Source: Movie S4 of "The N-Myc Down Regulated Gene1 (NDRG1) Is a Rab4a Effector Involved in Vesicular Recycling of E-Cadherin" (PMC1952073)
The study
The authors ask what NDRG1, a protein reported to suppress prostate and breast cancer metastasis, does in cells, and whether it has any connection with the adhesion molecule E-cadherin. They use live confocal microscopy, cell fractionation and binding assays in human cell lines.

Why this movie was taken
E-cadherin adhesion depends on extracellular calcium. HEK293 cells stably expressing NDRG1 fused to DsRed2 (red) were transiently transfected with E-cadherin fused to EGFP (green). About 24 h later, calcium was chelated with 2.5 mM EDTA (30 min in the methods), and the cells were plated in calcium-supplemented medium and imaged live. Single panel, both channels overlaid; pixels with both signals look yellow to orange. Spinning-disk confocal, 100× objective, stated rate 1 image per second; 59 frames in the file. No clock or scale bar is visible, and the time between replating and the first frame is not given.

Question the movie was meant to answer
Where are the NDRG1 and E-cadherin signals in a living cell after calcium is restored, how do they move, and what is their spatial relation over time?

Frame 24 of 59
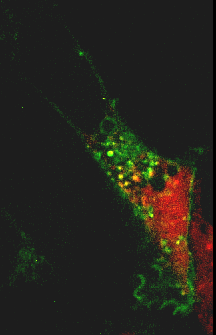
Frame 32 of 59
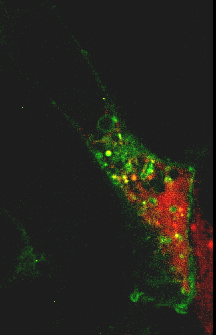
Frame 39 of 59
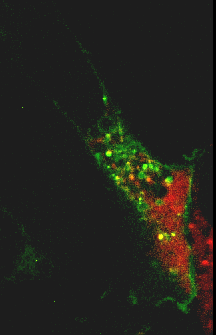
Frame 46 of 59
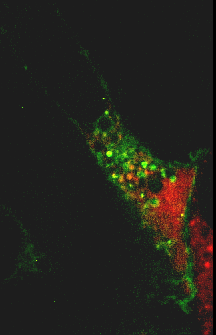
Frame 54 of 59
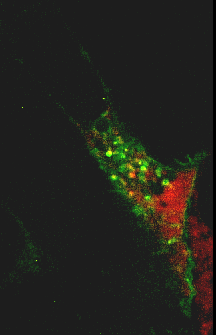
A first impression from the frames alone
NDRG1-dominant and bright dual-labelled puncta stay put while NDRG1-poor E-cadherin compartments move. Seen: an NDRG1-dominant punctum keeps nearly the same position and signal balance from about frame 20 to 59, which the notes do not follow. The bright dual-labelled punctum near the processes also remains still. Nearby E-cadherin rings and puncta move, meet and rearrange. The early dual-labelled rod is a clear exception. Inference: strong NDRG1 enrichment may mark a tethered or slow endosomal state, and more mobile carriers may have little NDRG1. DsRed2 aggregation or lysosomal capture is a serious alternative, because DsRed2 is tetrameric.

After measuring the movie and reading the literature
Two slow spots, not a slow NDRG1 class
In one filmed cell, one spot rich in the protein NDRG1 and one bright spot carrying both NDRG1 and E-cadherin stay nearly in place, but across 45 tracked compartments those richer in NDRG1 were not slower.

First, what could not be tested: motion in depth, other cells, a monomeric tag, organelle markers and NDRG1 depletion. The tests that could be run, displacement and persistence against NDRG1 share, came out against the claim.

E-cadherin enters endosomes when calcium is removed and returns to the surface afterwards; the source paper proposes that NDRG1 rides on these recycling endosomes. The first reader saw an NDRG1-dominant spot and a bright dual-labelled spot stay still while NDRG1-poor compartments moved, and suggested that NDRG1 enrichment marks a tethered state.

Both spots (2 of 2, one cell) are real. The NDRG1-dominant one shifts 2.9 px over frames 20-59 and the dual one 1.7 px over the whole movie. The first is trackable from frame 11. They drift left together, so part of their motion is the cell's. Their steady colour is partly saturation.

The class contrast fails. Across 45 tracks, NDRG1 share does not predict displacement (rho +0.16, p 0.30; the claim needs a negative value). Linking is unreliable among crowded vesicles, so I also asked how often a peak of the same colour remains in place. With both named spots excluded, NDRG1-rich peaks persist less than NDRG1-poor ones at 10 and 20 frames (differences -0.13 and -0.11, intervals below zero). NDRG1-rich movers and NDRG1-poor slow compartments both exist.

One result leans the other way. Peaks with balanced labelling persist more often at 5 frames (0.51 against 0.34 and 0.26). They are also brighter; matching brightness brings 0.51 down to 0.32, and most hits at 20 frames come from one small patch. Red image structure also decays slightly more slowly than green. A weak effect remains possible, and power for a 1 px effect was only 0.57.

With transferrin in place of E-cadherin, NDRG1 share again does not predict displacement. In the NDRG1-only movie, puncta and tubules rearrange. The paper describes NDRG1 vesicles as motile and fusing, and neither its text as read nor Figures 1-7 and S1 analyse mobility by content.

Slow and fast endosomes are known to coexist, some jiggling in place throughout a recording (PMC8394768), and protein-linked tethering has been tested for SNX19 (PMC8316374). I infer, without a test of cause, that the two spots belong to the ordinary slow fraction. DsRed2 aggregation or lysosomal capture could account for one of them. Clipping of weak red, from 31% to 51% of cell pixels, makes 'NDRG1-poor' an unsafe label.

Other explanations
1. NDRG1 enrichment marks a tethered or slow state (about 5%). The tests that would decide it came out against it (rank correlation, persistence) or cannot be run here (3D tracking, NDRG1 depletion). For: one NDRG1-dominant punctum persists 49 frames; dual-labelled peaks have raw excess persistence at 5 frames. Against: no negative relation; NDRG1-rich peaks other than that one persist least (0.03 at 20 frames); brightness matching removes most of the dual excess.
2. DsRed2 aggregation or lysosomal capture makes at least one of the two spots static (about 25%; compatible with the main explanation). Untested: needs a monomeric tag and a lysosome marker. For: tetrameric DsRed aggregates with lysosomal and autophagic bodies in mouse heart (PMC5342341). Against: the red punctum keeps a green signal; NDRG1-DsRed2 puncta and tubules rearrange in S2; a red elongated body seems to merge into the site in frames 8-13.
3. Fixed camera pixels: excluded for both spots, which shift with the cell and have vesicle size.
4. Display clipping. Red-floor pixels rise from 31% to 51% of the cell area, while Figure 7 shows red throughout the cell. 'NDRG1-poor' partly means below threshold, so shares are unreliable. It cannot create the stillness.
5. Brightness: brighter peaks are re-found more easily. This accounts for most of the dual-labelled excess at 5 and 10 frames.

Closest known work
Nearest: PMC8394768 (opened in passages): slow, one-position and fast endosomes coexist in living cells; same behaviour, no NDRG1 or E-cadherin. PMC8316374 (opened in passages): SNX19-bearing endolysosomes are less motile than neighbours in the same field; same kind of claim, properly tested, different protein. PMC1952073 (source, opened): NDRG1 vesicles motile and fusing with E-cadherin vesicles; no mobility-by-content analysis found. PMC5342341 (opened in passages): tetrameric DsRed aggregation in mouse heart; supports the artefact concern, not this fusion or cell. PMC3909102 (NDRG1 and vesicle transport): listing only, not opened. Left as new: only that these two spots in one cell are slow, which needs no new explanation.

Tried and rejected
Tracking on green peaks, red peaks, their maximum and their mean, each with 3 and 5 px linking: no negative relation reached p<0.05. One positive one came close (red peaks, 5 px, median step, rho +0.32, p 0.051), and red share against track length was negative in one setting (maximum, 5 px, rho -0.27, p 0.044), both opposite to the claim. Frames 20-59 alone: rho +0.14, p 0.39, n 39. Bright objects being slower: not found in S4 or S2. Whole-cell drift: registration gave up to about 3 px. Hot pixels: rejected for both puncta. Five-frame displacement is limited by linking here (shuffled frames give a median of 2.1 px and 13 tracks of at least 8 frames), so non-linking tests were added. Not testable: colour bleed-through (no single-label control with E-cadherin-EGFP), 3D motion, other cells, endogenous or monomer-tagged NDRG1, markers, NDRG1 depletion.

